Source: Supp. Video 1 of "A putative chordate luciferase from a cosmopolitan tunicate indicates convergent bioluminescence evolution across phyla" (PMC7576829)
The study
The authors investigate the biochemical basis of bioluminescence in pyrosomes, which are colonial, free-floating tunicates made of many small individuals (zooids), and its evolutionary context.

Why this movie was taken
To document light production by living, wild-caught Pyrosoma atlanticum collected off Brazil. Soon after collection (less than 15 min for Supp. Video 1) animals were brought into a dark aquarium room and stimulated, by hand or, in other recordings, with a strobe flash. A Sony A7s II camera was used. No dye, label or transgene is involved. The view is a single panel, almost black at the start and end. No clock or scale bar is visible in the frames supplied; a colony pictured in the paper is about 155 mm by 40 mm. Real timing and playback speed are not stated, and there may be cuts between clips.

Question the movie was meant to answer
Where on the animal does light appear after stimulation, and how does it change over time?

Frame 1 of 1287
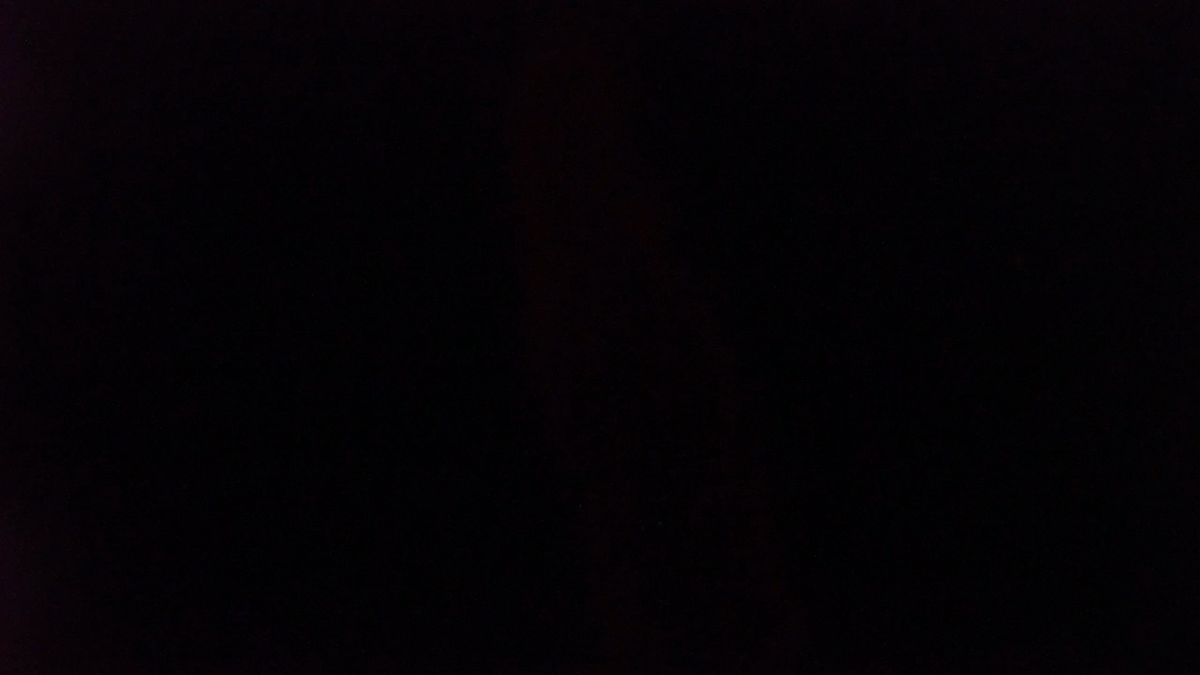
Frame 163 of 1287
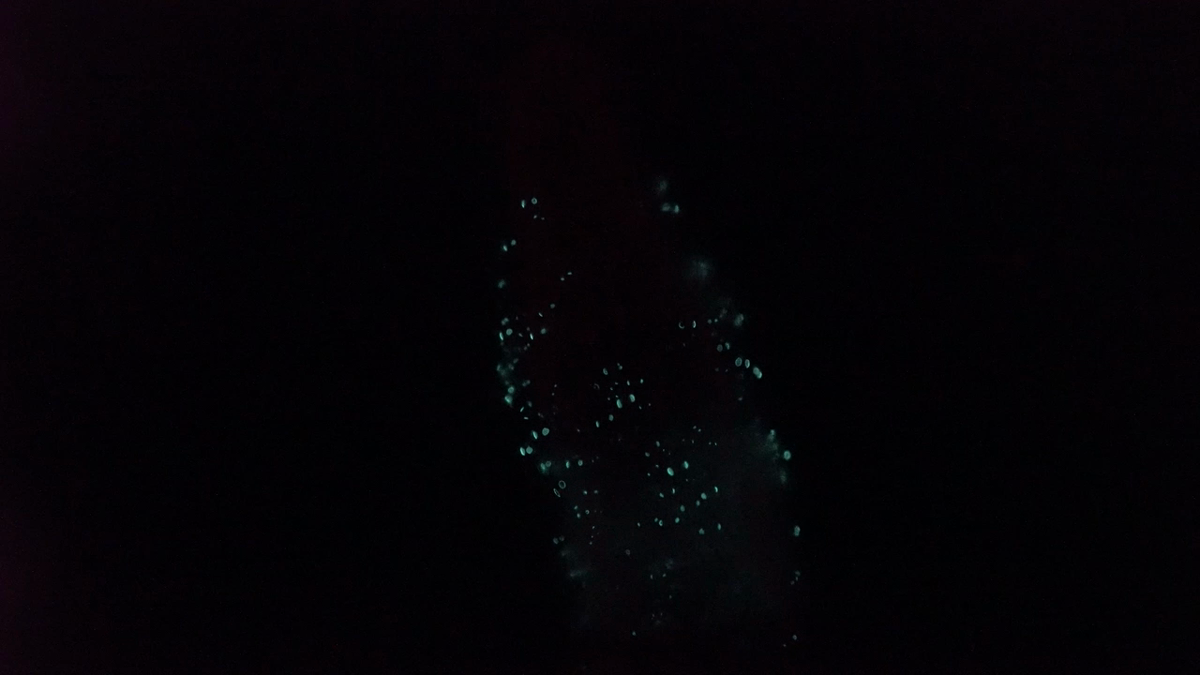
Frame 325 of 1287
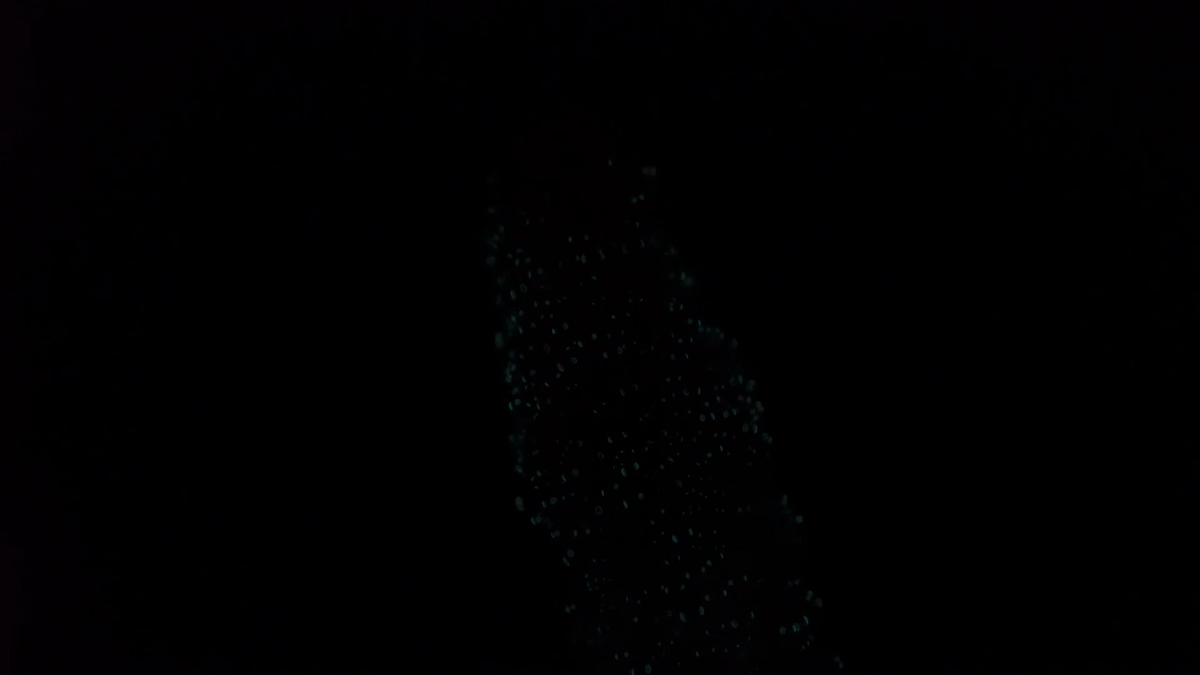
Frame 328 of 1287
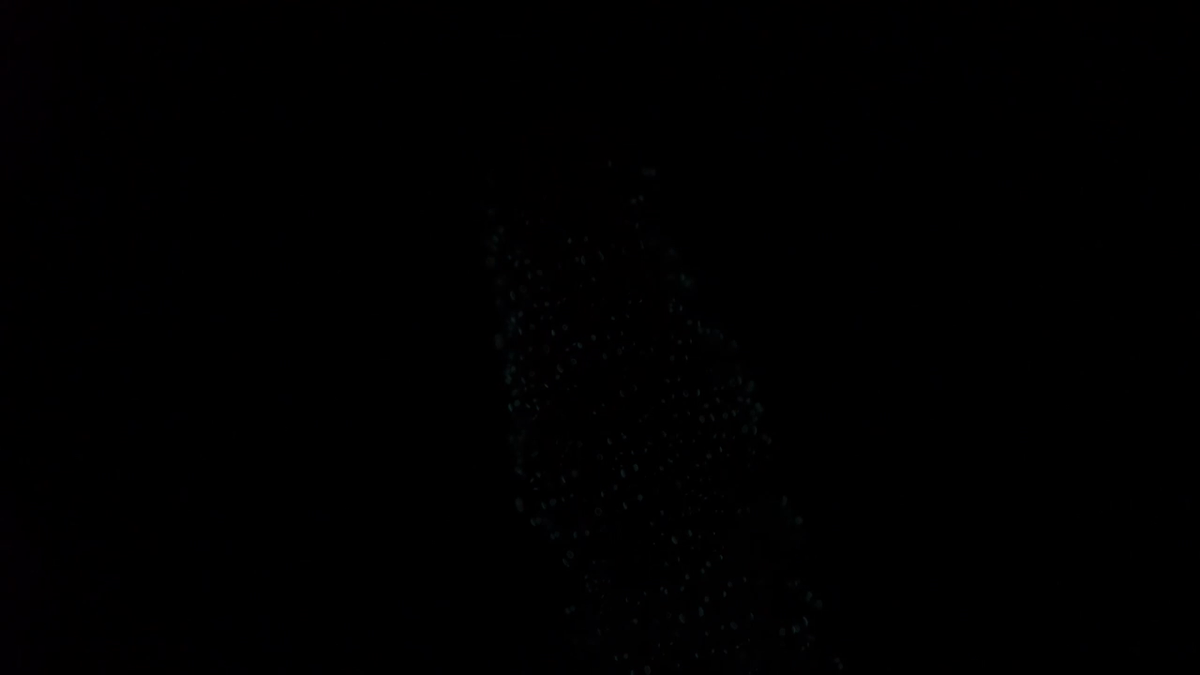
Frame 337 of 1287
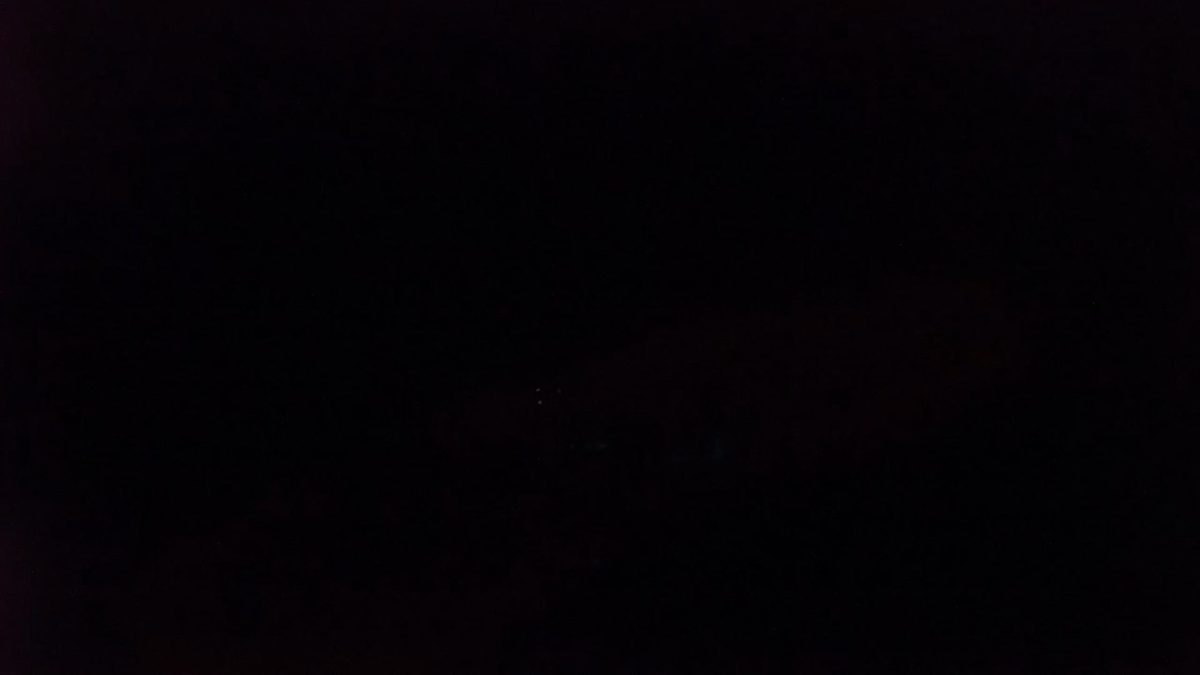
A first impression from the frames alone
Two-step recruitment: the response stalls, then fills almost the whole wall. Seen: the lit organs are nearly the same in frames 147, 163 and 183. By 220 many faint organs appear together in the upper wall, on both flanks and between organs already lit, and by 256 the wall is densely lit. A simple spread from one touch would more naturally advance steadily. Inference: a second unseen touch may have started the second step, or the summed glow may have slowly brought many zooids past a light threshold. The second step is broad, like the relighting in the third clip.

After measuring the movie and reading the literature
Pyrosome colony lights up in two bursts
In one clip of one glowing pyrosome colony, light organs switch on in two bursts with a short lull between them, but the view also shifted as the second burst began, so a second touch cannot be told apart from signalling within the colony.

What started the second burst is untested: the file has no record of touches and no fixed camera. What follows concerns one clip of one colony.

A hand-stimulated Pyrosoma colony goes from dark to almost fully lit. I tracked 348 light organs back from frame 295. They come on in two bursts, near frames 144 and 246, with a trough at 187-208: 34 onsets in 139-156, 9 in 187-204, 48 in 220-237. Raw spot counts agree: 0.29 new spots per frame in the trough, then up to 3.0. A flat rate through the first burst and trough would give so few with chance 0.007, for a window picked after looking. The first reader's stall at 147-183 is misplaced; spots rise from 94 to 130 by 184. The second burst is broad: 219 of 348 organs, in all four quarters of the wall.

The view begins to shift at 187-193 and jerks at 205-217, as onsets pick up. Early organs also become slightly brighter, 25 of 30. That fits a second disturbance. Against it, the shift is rigid, and the one speck I could follow outside the colony moves with it, so the camera may simply have been moved. Nor does image motion mark new bursts: it goes with a single rise in clip 2 and with fading in clip 4.

The idea that growing glow brought zooids past a threshold gets no support. Onset in the second burst does not follow light from lit neighbours, and planted couplings of 0.2 would have been found in 86% of runs. I have no real light relay as positive control, and a near-uniform glow would escape.

A second phase from within the colony stays open, but support is thin. Supp. Video 3 shows a late regional re-lighting with a still view and no flash in the frames. My first count overstated it; the corrected rise is 63 to 81 spots, and 51 of 53 newly bright organs had been lit before. No other movie opened shows two bursts of first lighting (0 of 3), and clips 2 and 3 show one rise each.

The source paper, the nearest I opened, reports a light wave and both kinds of stimulation, but no lull, onset curve or touch times. Only the two-burst timing is left as new.

I put a second disturbance at 0.45 and a phase from within the colony at 0.35. One timed touch filmed with a fixed camera would decide.

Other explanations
1. Second phase from within the colony, no new stimulus: 0.35. For: the shift can be plain camera movement; Supp. Video 3 has a late re-lighting with shifts of 0.1 px or less and no flash in the frames. Against: that re-lighting is small (63 to 81 spots), regional, and 51 of 53 newly bright organs had been lit before, so it is not first recruitment. No test here separates it from a second disturbance.
2. Summed glow passing a light threshold, the first reader's idea: 0.1. Against: onset in the second burst (219 organs) does not follow estimated light from lit organs (rho 0.02, -0.01) or distance to the nearest (0.09). Planted couplings of 0.2 and 0.3 were detected in 86% and 100% of runs. Limits: no real case of light relay was recovered as positive control; in the first burst the relation is weak and of the wrong sign (nearest-lit rho -0.22, 92 organs). A near-uniform glow or unseen light would escape.
3. Focus, rotation, tracking or threshold artefact: 0.05. Against: raw counts show the trough, at all thresholds, with a rigid shift.
4. Slow dim organs: dim ones do cross late (rho -0.65), but 30%-of-own-maximum onsets keep the trough.

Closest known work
PMC7576829 (source, opened): same animals; reports the zooid-to-zooid light wave and triggering by touch and light. Left as new: only the two-burst timing in one clip. Its reference 22, cited for wave speed, may describe secondary responses; I did not read it, and a search for a title recalled from memory did not find it. PMC13245900 (sea pen, not opened, abstract opening only): touch-triggered waves in another colonial animal, under nervous control. PMC4632506 (tunicate review, not opened): related by subject only.

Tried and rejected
- Stall at 147-183: rejected; the lull is about 187-208.
- My first counts for Supp. Video 3 (70 to 214 spots) were wrong: the brightness cap split saturated spots into many. Uncapped: 63 to 81. Spot counts in the clip 3 part of a check have the same fault and are not used.
- My first statement that early organs do not brighten was too strong: 25 of 30 rise slightly.
- Light dose as timer of the second burst: no relation found.
- Likeness to clip 3: weak; 2 to 152 spots in 12 frames (664-676) against about 90 frames here.
- Touch seen as local deformation: quadrant shifts agree within 1 px per step, one 3-frame step at a time.
- Separating camera from colony motion: one usable speck; its small offset changes are near the tracking error.
- Weak outward trend in the second burst (r=0.36 v shuffle maximum 0.25): origin not tied to any visible contact.
- Physical speed: no scale or playback rate.

